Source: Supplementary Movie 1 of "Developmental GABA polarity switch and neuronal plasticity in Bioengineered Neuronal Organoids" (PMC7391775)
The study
The authors grow human induced pluripotent stem cells in a collagen I hydrogel and direct them with small molecules and growth factors to form neurons and glia. They follow the activity of the resulting organoids at different culture ages by calcium imaging and electrical recording.

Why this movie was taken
It is an overview of calcium activity in one organoid, "BENO 1", on culture day 21, in the part of the study describing spontaneous activity in young organoids. No drug or electrical stimulation is mentioned for it. The whole organoid was loaded with the calcium dye Fluo-8-AM (green, brighter when calcium rises) and filmed by confocal microscopy under perfusion with artificial cerebrospinal fluid at 37 °C. Single panel; the printed clock runs from 0 to about 291 s. Scale bar 100 µm. The methods give 2–5 images per second; many frames in the file are repeats. The paper does not identify the individual structures in view, including the very bright object at upper left.

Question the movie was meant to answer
What calcium activity, if any, occurs across the organoid at this age, and how is it distributed in space and time?

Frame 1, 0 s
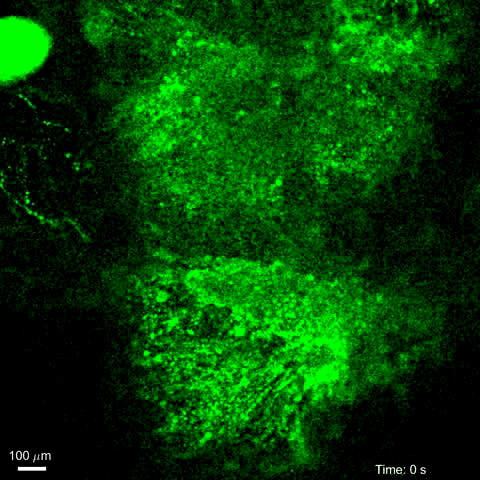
This young organoid is a millimetre-scale tissue of human cells in collagen, where iPSC-derived progenitors are becoming neurons and, eventually, glia. Cells take up Fluo-8-AM and their esterases trap it inside, so the dye reports cytosolic calcium. In neurons generally, spikes open voltage-gated channels and calcium jumps within a fraction of a second, then is pumped out over seconds; progenitors and glia more often release it slowly from internal stores. The recording asks whether cells at day 21 fire without stimulation, and whether they do so singly, in local clusters or together through synapses or gap junctions.

At time zero the dye-loaded cells form two broad territories with a dimmer band between them. Cell-sized grains, probably somata, pack the lower territory, where parallel streaks suggest aligned processes or elongated cells. Thin, beaded strands beside the upper territory are probably neurites. The large, saturated oval above them is far bigger than one cell and remains unidentified; saturation would hide any calcium change in it.

One frame cannot separate high calcium from heavy dye loading, dense packing or a better focal depth, so the brightest patch in the lower territory is not yet evidence of activity. This is the reference against which transients must be judged.

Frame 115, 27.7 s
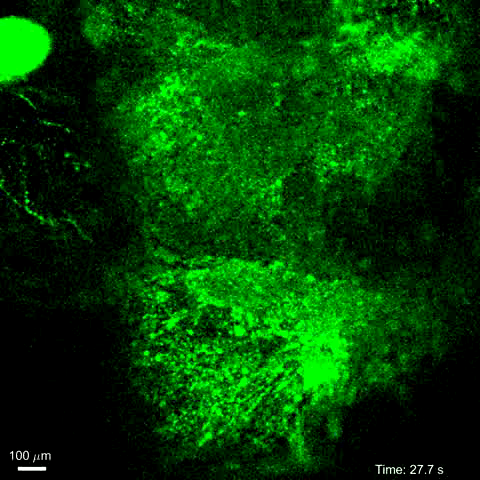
The far upper cluster wakes first, and about a second later the dense patch joins it, without any stimulus. All groups hold baseline until about 26.2 s. By 26.7 s Fluo-8 rises weakly over roughly 100 µm at the organoid's far upper edge while the patch is still quiet. At 27.7 s the upper cluster jumps over 200–300 µm, and the patch's dim centre fills over about 100 µm, together with thin process-like strands at its flanks. The rest of the somata-rich field and the beaded strands stay near baseline, so a focus or illumination change is unlikely. The lower patch, ambiguous at time zero, now shows real activity.

Both areas span several cell widths, so cells within a cluster probably rise together through early synapses or gap junctions. The two sites lie about 1.1 mm apart with no visible activity between them. Long axons could carry excitation from one to the other, a shared input could reach both, or they could coincide by chance; one episode cannot decide. The patch's rise within half a second fits neuronal spiking, whereas the upper cluster's stepwise rise could be either gradual recruitment of neurons or slower store release.

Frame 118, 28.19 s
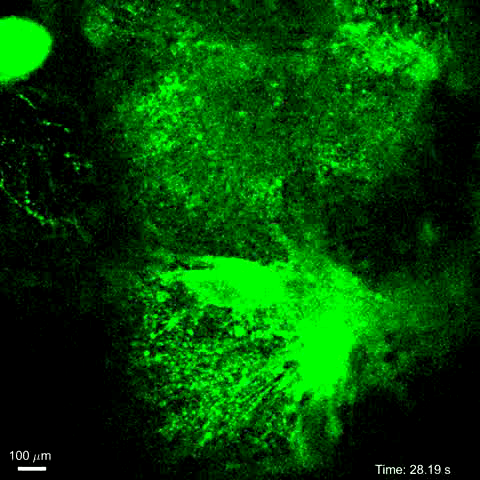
Activity now recruits a large domain of the lower territory at once. Within half a second Fluo-8 saturates across a lens-shaped cluster roughly 350 µm long at the territory's upper margin, and the dense patch expands. The tissue between them rises at least as steeply, so the two clusters are parts of one active domain reaching almost 1 mm with its branches. Thin branches, probably neurite bundles, also light up toward the upper territory, downward from the patch, into the tissue on its outer flank and along the nearest streaks. The rest of the grainy, streaked field barely changes, so recruitment is selective.

This speed strengthens the case for neuronal bursting: spikes opening voltage-gated channels can load many cells with calcium this fast. Astrocyte calcium waves carried by gap junctions and ATP travel at roughly 10–20 µm per second (PMC5640625) and could not cross the roughly 400 µm between cluster centres in this interval. Synapses or electrical coupling probably link the cells, but a shared input remains possible. The far upper cluster reaches its own peak in the same half second, as expected if it shares the episode, though the route of any link is not visible.

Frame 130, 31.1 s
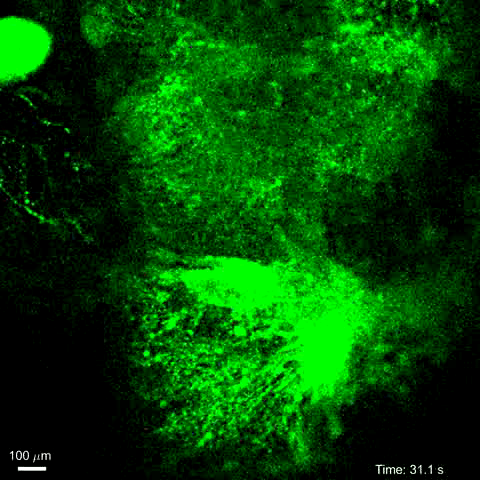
The burst has stopped recruiting large groups, and its cells now hold their calcium high. Fluo-8 between the two lower clusters peaks at about 29 s, then recedes, while the lens-shaped cluster and dense patch stay saturated and shrink only marginally at their edges. An onset within half a second followed by about 3 s of elevation fits neuronal bursting with slow calcium clearance. Continued firing, store release triggered by the entering calcium, or dye buffering could all prolong it, and saturation hides any decline or repeated spiking in the cluster cores.

The far upper cluster fades faster, losing nearly half of its rise by 31 s as its diffuse glow gives way to separate grains. It peaked with the lower domain, so this faster recovery probably reflects a smaller load or quicker clearance rather than a separate event.

The streaked somata-rich field is mostly quiet but not wholly excluded: streaks beside the patch stay elevated, and a cell-sized site farther into the field has jumped since 28.2 s. Activity therefore favours selected groups, with a few participants among their neighbours.

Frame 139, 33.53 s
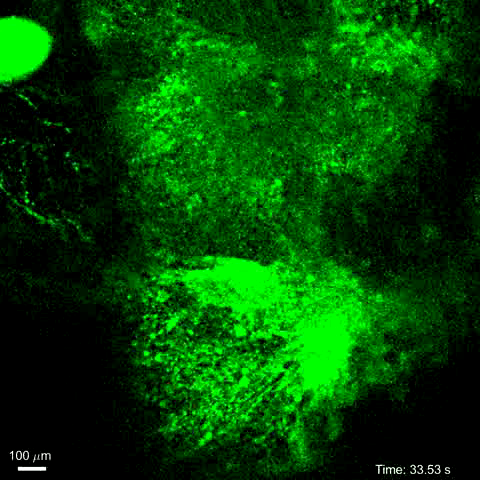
The two lower clusters are now recovering: calcium is being cleared faster than it enters. Fluo-8 declines gradually from 31 to 33.5 s, with no renewed jump that would mark a second large burst. The lens-shaped cluster breaks into grains along its lower flank, the dense patch loses saturation at its margins, and the tissue between them dims. This inward retreat need not be a travelling wave, because weaker or less densely packed edges would drop below saturation first.

More than 5 s after an onset that took under half a second, the cores are still saturated. Plasma-membrane and ER pumps, Na⁺/Ca²⁺ exchange and mitochondria are probably removing the calcium, perhaps against residual firing or store release. The two clusters decline together, as expected if one episode engaged both, though similar clearance rates would look the same. The far upper cluster dims slightly further, and no new group is recruited.

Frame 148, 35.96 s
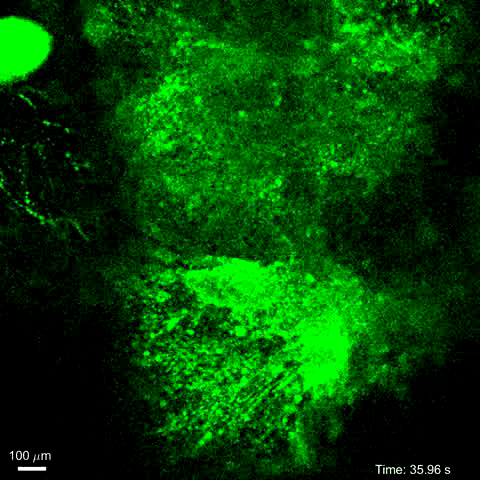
The two lower clusters continue to clear calcium without another burst. Between 33.5 and 36 s, Fluo-8 falls gradually and the lens-shaped cluster's saturated area shrinks by over a third, to less than half of its peak. Its lower half now resolves into cell-sized grains, so the earlier solid glow probably came from many active somata and the neurites packed between them. The tissue linking the clusters dims too.

The dense patch keeps a larger saturated core, which refines my earlier statement that the two decline together: both are falling, but they leave saturation at different times. The patch was already brighter at time zero and active before the lens-shaped cluster joined, so heavier dye loading, a larger calcium load, slower extrusion or residual firing could each explain the lag.

Nearly 8 s after the abrupt onset, calcium is still elevated, longer than a single spike would usually leave it. That favours a burst or prolonged depolarisation, perhaps with store release. The upper territory and the beaded strands show no new transient.

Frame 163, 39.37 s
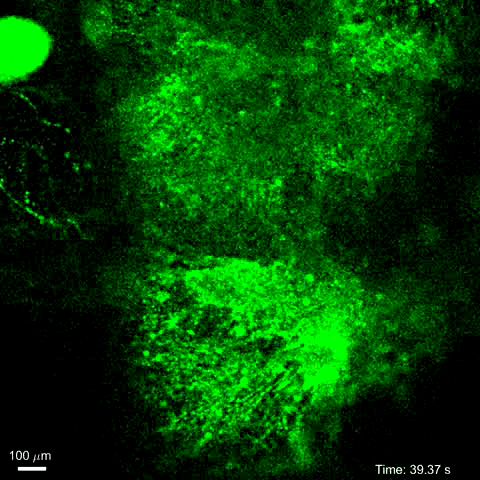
The two lower clusters keep clearing calcium, and the dense patch now loses saturation from within. Between about 36 and 39 s, Fluo-8 falls first to a mottled texture and then to a distinctly dimmer centre inside a still-saturated rim. The lens-shaped cluster fades more evenly, leaving little solid saturation and more separate grains.

The patch had a dimmer centre before the burst too, so its cells are probably returning toward their resting pattern. The persistent rim may therefore reflect heavier dye loading, denser packing or higher resting calcium rather than continued firing. This makes dye loading a stronger explanation for the patch's later exit from saturation, although slower extrusion remains possible.

Recovery is still under way about 11 s after the abrupt onset, far slower than recruitment. That fits pumps and exchangers working through a large calcium load, perhaps prolonged by store release or dye buffering. No second burst appears, and the upper territory and beaded strands show no clear transient.

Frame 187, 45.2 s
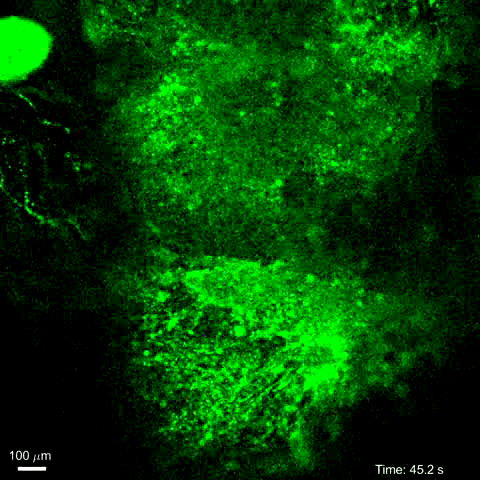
The two lower clusters are in the slow tail of recovery, and no group of cells fires a new burst. Between 39 and 45 s, Fluo-8 in the lens-shaped cluster slips from patchy saturation to a dimmer, mostly granular texture. The dense patch's dim centre becomes clearer as the surrounding rim thins and turns mottled.

Because the rim is still fading, heavy dye loading cannot be its whole explanation: some of its signal at 39 s was calcium left from the burst. What remains could be resting fluorescence from heavily loaded cells or residual calcium.

The fall is now much gentler than just after the burst, as expected when pumps and exchangers work on a shrinking load, with mitochondria perhaps releasing stored calcium slowly. About 17 s after the abrupt onset, the cells have not re-fired. They may be refractory, through depleted synaptic vesicles or calcium-activated potassium currents, or may simply lack a trigger. The upper territory and beaded strands show no clear transient.

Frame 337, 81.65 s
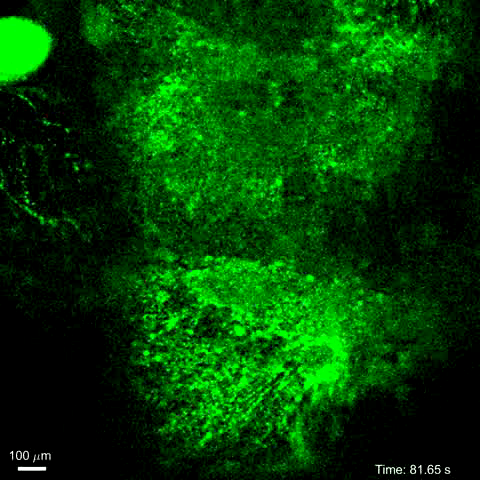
The lower clusters finish clearing their calcium load and then rest, with no new group burst. Fluo-8 in the lens-shaped cluster fades a little more until roughly 57 s, then holds a dim, grainy level to 82 s. The upper territory stays about as bright, so general bleaching is unlikely to explain that fade.

The dense patch also settles, keeping its dim centre and bright rim with little further loss. A rim this steady nearly a minute after the burst is probably mostly resting fluorescence from heavily loaded or tightly packed cells, though chronically raised calcium would look the same.

One site about 35 µm wide in the streaked field, probably a single cell or a close pair, fires alone at about 60 s. Its calcium jumps within half a second and recedes over roughly 10 s while its surroundings stay flat. This is the site that rose with the burst, so it can join the network yet also fire by itself without starting a burst. That makes poor outward coupling, or too little summed drive in a sparse young network, a likelier reason for the silence than simple refractoriness.

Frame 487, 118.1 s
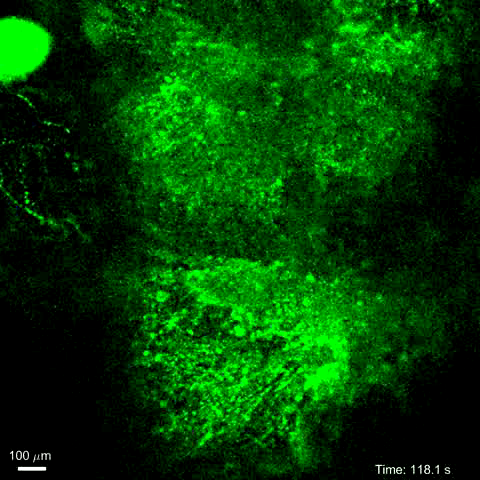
The lower clusters stay at rest, but in the upper territory a small group of cells raises its calcium. Fluo-8 is steady there until about 116.2 s, then climbs for about 1.5–2 s in a diffuse spot roughly 75 µm wide at the inner edge of the territory's grainy cell cluster, while its surroundings change little. That is several cell widths, so it could be several neighbouring cells, one large soma with its processes, or out-of-focus cells.

The climb is gradual compared with the half-second surge of the first burst. It fits store release in progenitors or glia, or neurons recruited one after another or firing a train of spikes; the movie cannot tell these apart.

The site lies about 600 µm from the lens-shaped cluster, which shows no matching rise, so a separate local source is more likely than a repeat of the first burst. That burst's lower clusters have now gone about 90 s without repeating as a group, so simple refractoriness is an unlikely explanation for the whole silence.

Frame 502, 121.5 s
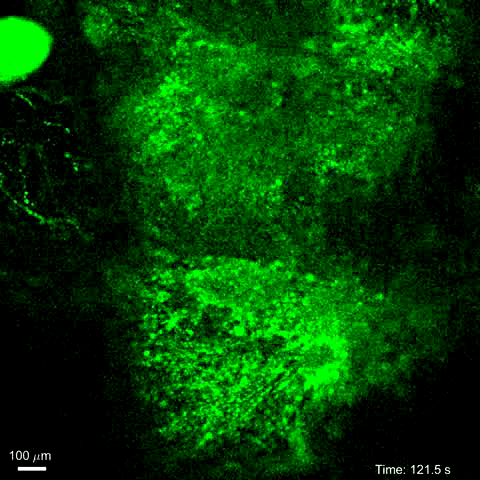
The small group of cells in the upper territory peaks and begins to clear its calcium without recruiting its neighbours. The Fluo-8 spot is brightest at about 118.6 s, holds for about a second, then declines; at 121.5 s it still keeps roughly two thirds of its rise. The event stayed local, about 75 µm wide, so it was not the start of a spreading wave.

This recovery is only partial, and it follows a rise of about 2 s. Slow store release in progenitors or glia therefore fits at least as well as a burst of spikes, and nothing here shows a particularly small load or fast extrusion. Failure to spread suggests weak output connections or too few active cells to bring neighbours to threshold.

In the streaked field, the cell-sized site that fired alone at 60 s fires again at about 119.6 s, jumping within half a second while its surroundings stay flat. Two separate local sources are thus active within about 3 s. The lens-shaped cluster and dense patch stay at baseline, so neither event has yet a visible link to the network that burst first.

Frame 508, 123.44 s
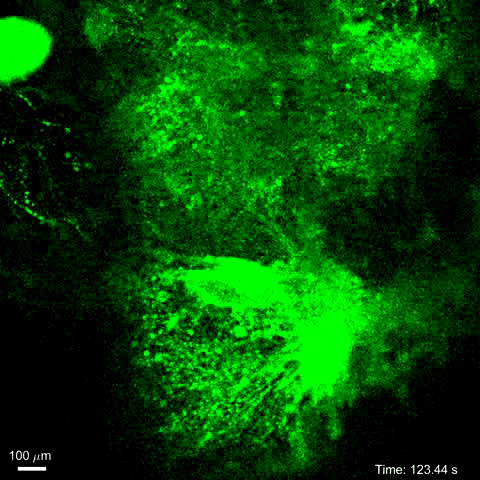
The same network fires a second burst, but without the far upper cluster's early lead. Fluo-8 fills the dense patch's dim centre at 122 s, again with its thin flanking strands. Half a second later the patch and most of the lens-shaped cluster saturate, and the far upper cluster brightens with them, whereas in the first burst it was active about a second before the patch. The activated area then closely matches that of the first burst, including the fine branches toward the upper territory, perhaps neurites carrying spikes. Most of the streaked field changes little.

Recurrence after about 94 s makes chance coincidence unlikely, so I now favour a functional link between the far upper and lower groups, probably long axons or a shared input. The changed order suggests that no single site always starts the burst, although the patch's lead over the upper cluster is one image here, and line-by-line scanning could create part of it. The patch does precede the lens-shaped cluster both times.

The cells can clearly re-fire, consistent with waiting for a trigger. The upper-territory spot is still elevated and the streaked-field cell fired about 2.5 s earlier, so local activity could have contributed; one pairing cannot show it.

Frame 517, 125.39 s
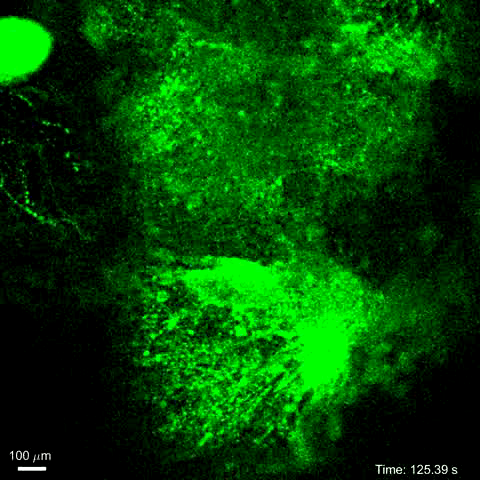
The second burst has passed its peak, and its cells are now clearing calcium without recruiting new groups. Fluo-8 recedes from about 123 s: the lens-shaped cluster turns grainy along its lower flank, the tissue between the two lower clusters dims, and the dense patch pulls in slightly while its core stays saturated. The far upper cluster leads the decline and has lost about 40% of its rise by 125.4 s. It fell just as early after the first burst, so its quicker recovery is probably a property of that group.

The fine strands running toward the upper territory dim at much the same pace as the tissue between the clusters and keep roughly two thirds of their rise. Their clearance alone therefore does not distinguish thin neurites from out-of-focus cells, although their branching shape still favours neurites.

About 3 s after onset, the lens-shaped cluster has lost more saturation than at the same stage of the first burst. The unsaturated tissue between the clusters also rose about a fifth less this time. The cells probably took in less calcium, perhaps through fewer spikes or fewer participating neurons.

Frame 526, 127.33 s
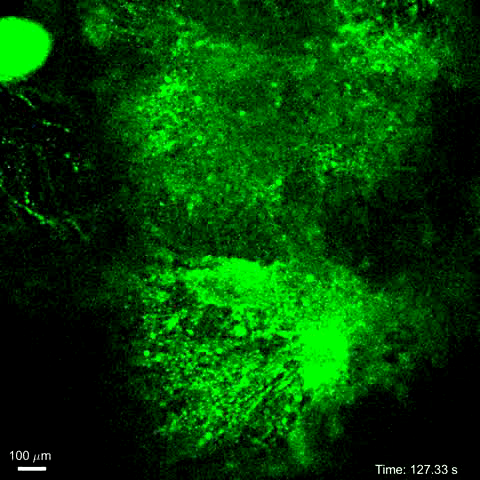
The cells of the second burst keep clearing calcium without firing again. Fluo-8 falls smoothly from 125.4 to 127.3 s: the lens-shaped cluster loses most of its solid saturation and breaks into cell-sized grains, the tissue between the lower clusters dims, and the far upper cluster's diffuse glow gives way to a grainier texture.

About 5 s after onset, the lens-shaped cluster looks much as it did nearly 8 s after the first, which strengthens the case for a smaller calcium load. Faster extrusion is less likely, since the same cells should have the same pumps and exchangers only 94 s later, but saturation hides both peaks.

The dense patch again lags, keeping a saturated core that is only starting to mottle at its edges. Repetition of this order suggests a stable local property, such as heavier dye loading or a larger calcium load, rather than chance residual firing.

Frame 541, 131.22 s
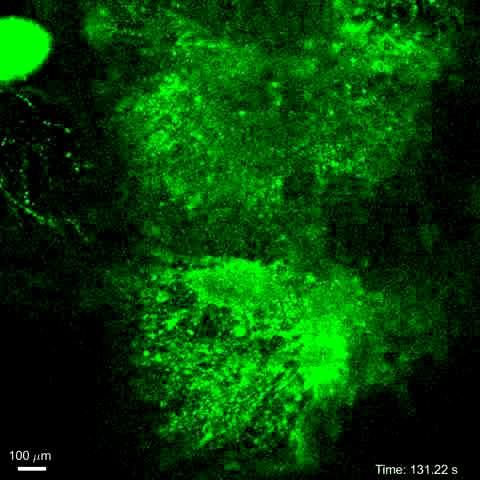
The second burst's cells keep pumping calcium out, and no group re-fires. From 127.3 to 131.2 s Fluo-8 falls gradually in the lens-shaped cluster, which keeps only patchy brightness along its upper margin, and in the tissue between the two lower clusters. The far upper cluster dims slightly further.

The dense patch now leaves saturation, its core turning mottled and then dimmer at the centre almost 9 s after onset. At this stage it lies well below its level 9 s after the first burst, and matches the level it then reached about 11 s after onset. The patch, its partner and the tissue between them are therefore all ahead of their first recovery, which suggests that the second burst loaded the whole lower domain less. Saturated peaks keep this a guess for the cluster cores.

The reappearing dim centre again points to a fixed pattern of loading or cell packing. In the streaked field, the site that fired alone at 60 and 119.6 s jumps again at about 130.7 s while the burst's cells are still recovering. Its firing is thus not tied to the group's bursts. The beaded strands show no clear transient.

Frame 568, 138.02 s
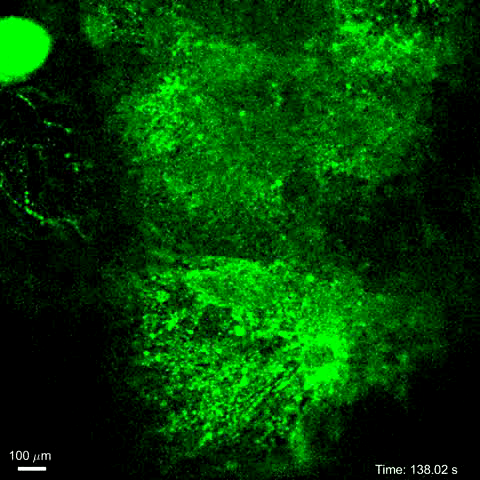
The second burst's lower clusters enter the slow tail of recovery, with calcium still being removed and no group firing again. Between 131 and 138 s, Fluo-8 in the lens-shaped cluster falls from patchy saturation to a dim, grainy interior with a thin brighter upper margin, and the tissue linking it to the dense patch dims slightly. The patch's dim centre sharpens inside its saturated rim. Most of this change comes early, then slows, as expected when pumps and exchangers work on a shrinking load.

About 15 s after onset, the lens-shaped cluster keeps only about half the residual signal it had 17 s after the first burst. It remains well ahead, while the patch's centre is now only slightly ahead. A smaller load in the lower domain still explains this best, because the same cells should have the same pumps only 94 s later.

The far upper cluster has nearly levelled off, perhaps because its cells took in less calcium. The streaked-field site that fired at 130.7 s declines over these seconds, and its neighbours show no clear transient.

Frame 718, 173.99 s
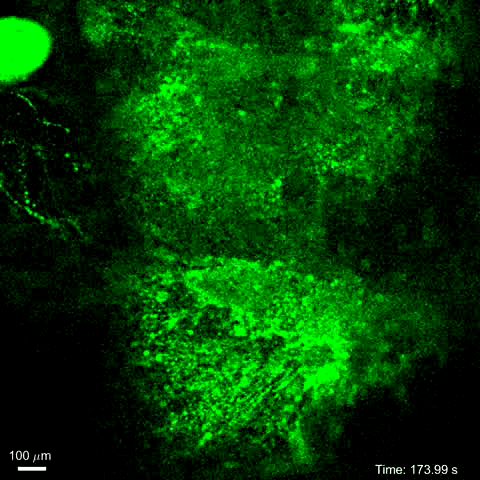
The second burst's cells finish clearing their calcium and the network rests again. Fluo-8 in the lens-shaped cluster loses its last patchy brightness along the upper margin in the first few seconds, then holds a dim, grainy level to 174 s. The dense patch keeps its dim centre and its bright rim thins only slightly, while the far upper cluster shows no further clear change.

The lens-shaped cluster comes within about 5% of its resting level some 20 s after onset, compared with roughly 27 s after the first burst. The faster return again fits a smaller load. Its pumps and exchangers restore the resting state each time, with no sign of calcium accumulating from one burst to the next.

About 51 s have passed since the second onset. Another large burst would have left a visible tail, so the network as a whole is quiet, though single cells may not be. This silence is still well short of the 94 s between the first two bursts, so it cannot show whether the network has a regular rhythm or fires irregularly when chance drive reaches threshold.

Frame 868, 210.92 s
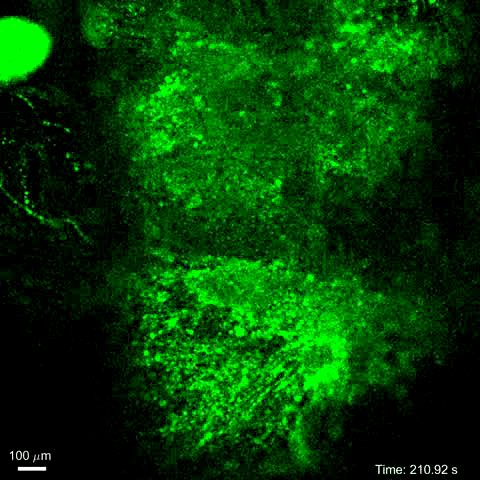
The network as a whole stays at rest from 174 to 211 s, but single cells do not. At about 174 s the same cell-sized site in the streaked field jumps within half a second, over roughly 35 µm, and its calcium recedes over some 10 s while its surroundings stay flat. A second, weaker site in the upper territory, about 45 µm wide, probably rises for a few seconds just after 175 s. No group follows either of them, so single-cell firing is not enough to start a burst.

Fluo-8 in the lens-shaped cluster remains dim and grainy, the dense patch keeps its dim centre inside a bright rim, and the far upper cluster only flickers. Because the resting signal neither drifts up nor fades much, leak and extrusion appear balanced in these cells, and dye loss or bleaching is too small to hide a large burst.

About 88 s have now passed since the second onset, nearly the 94 s that separated the first two bursts. The patch's dim centre has not filled, as it did just before the second burst. That lead was under a second or so, however, so its absence does not rule out an imminent burst.

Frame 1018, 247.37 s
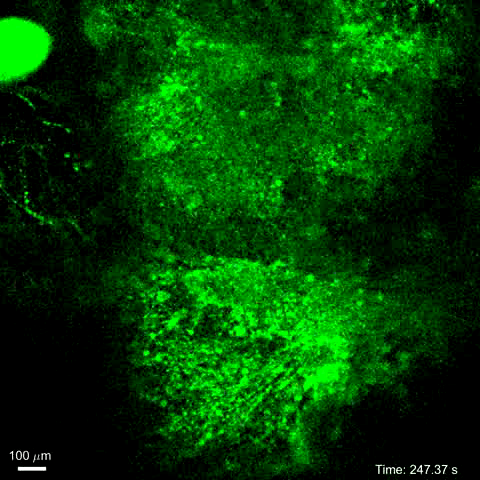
The network stays at rest, and its groups hold baseline calcium past the point where a regular rhythm would have brought a third burst. From 211 to 247 s the Fluo-8 signal in the lens-shaped cluster remains dim and grainy, the far upper cluster only flickers, and the dense patch keeps its dim centre inside a bright rim with no build-up.

In the upper territory, a site about 30 µm wide close to the earlier local event may rise for 2–3 s at about 223–225 s, then fade. It is near the limit of the noise, so I treat it as a possible single-cell transient rather than an established one. Nothing spreads from it.

About 125 s have passed since the second onset, well beyond the earlier 94 s gap. A large burst should have left a tail lasting tens of seconds, so a fixed 94 s pacemaker now looks unlikely. Irregular triggering fits better: in sparse young networks, spontaneous drive probably reaches threshold only occasionally. Two bursts are too few to establish the interval's distribution.

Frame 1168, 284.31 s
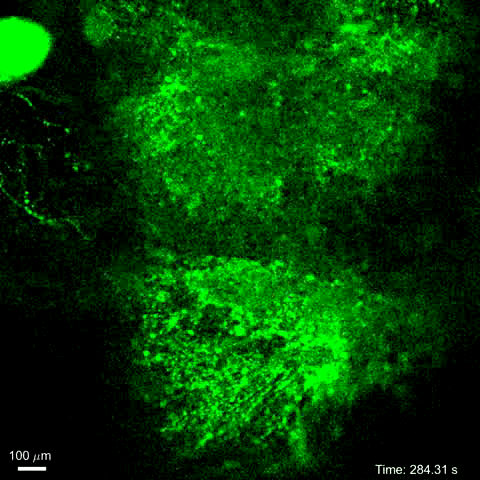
The network's large groups rest for another 37 s, while a single streaked-field cell fires once more. At about 264.9 s the site active at 60, 119.6, 130.7 and 174 s jumps again within a second and recedes over roughly 10 s, with its surroundings flat. It has now fired alone or outside a group onset repeatedly, at irregular intervals, which suggests intrinsic excitability or local input rather than drive from the bursting groups. The lens-shaped cluster remains dim and grainy, the far upper cluster and upper territory only flicker, and the dense patch keeps its dim centre inside its bright rim.

About 162 s have now passed since the second onset, over 1.7 times the first gap, which strengthens the case for irregular triggering. The steady Fluo-8 baseline argues against dye loss hiding a burst, and the firing cell shows that at least this one remains excitable. A slow decline in excitability elsewhere, for example from prolonged imaging or light exposure, cannot be excluded.

So far the organoid has shown two bursts shared by the same spatially restricted groups, one local event about 75 µm wide, and repeated firing of one cell. This probably reflects patchy early connectivity, with only some cells mature or connected enough to join.

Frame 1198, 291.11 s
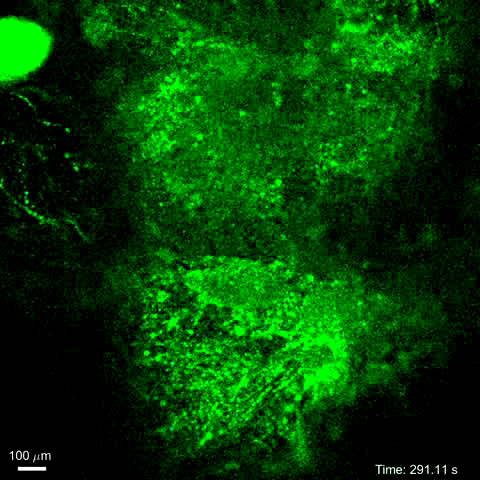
The network is still at rest when the recording ends, and its cells hold baseline calcium. From 284 to 291 s Fluo-8 only flickers in the lens-shaped cluster, the far upper cluster and the upper territory, and the dense patch keeps its dim centre, so no third burst is starting. A local event like the 75 µm one at 118 s, or the jumps of the streaked-field cell, should have been visible here, so this quiet extends to small groups, though not necessarily to single spikes.

The final silence of the groups is about 169 s, cut short only by the end of filming. Irregular triggering remains the simplest reading, with declining excitability still possible.

At day 21, then, this organoid's cells can fire together without stimulation, but rarely and only in selected clusters, while a few fire on their own between those bursts. Fast onset and shared recruitment point to early neuronal circuits. Blocking sodium channels or glutamate and GABA-A receptors would test that, and could help separate synaptic from gap-junction coupling.

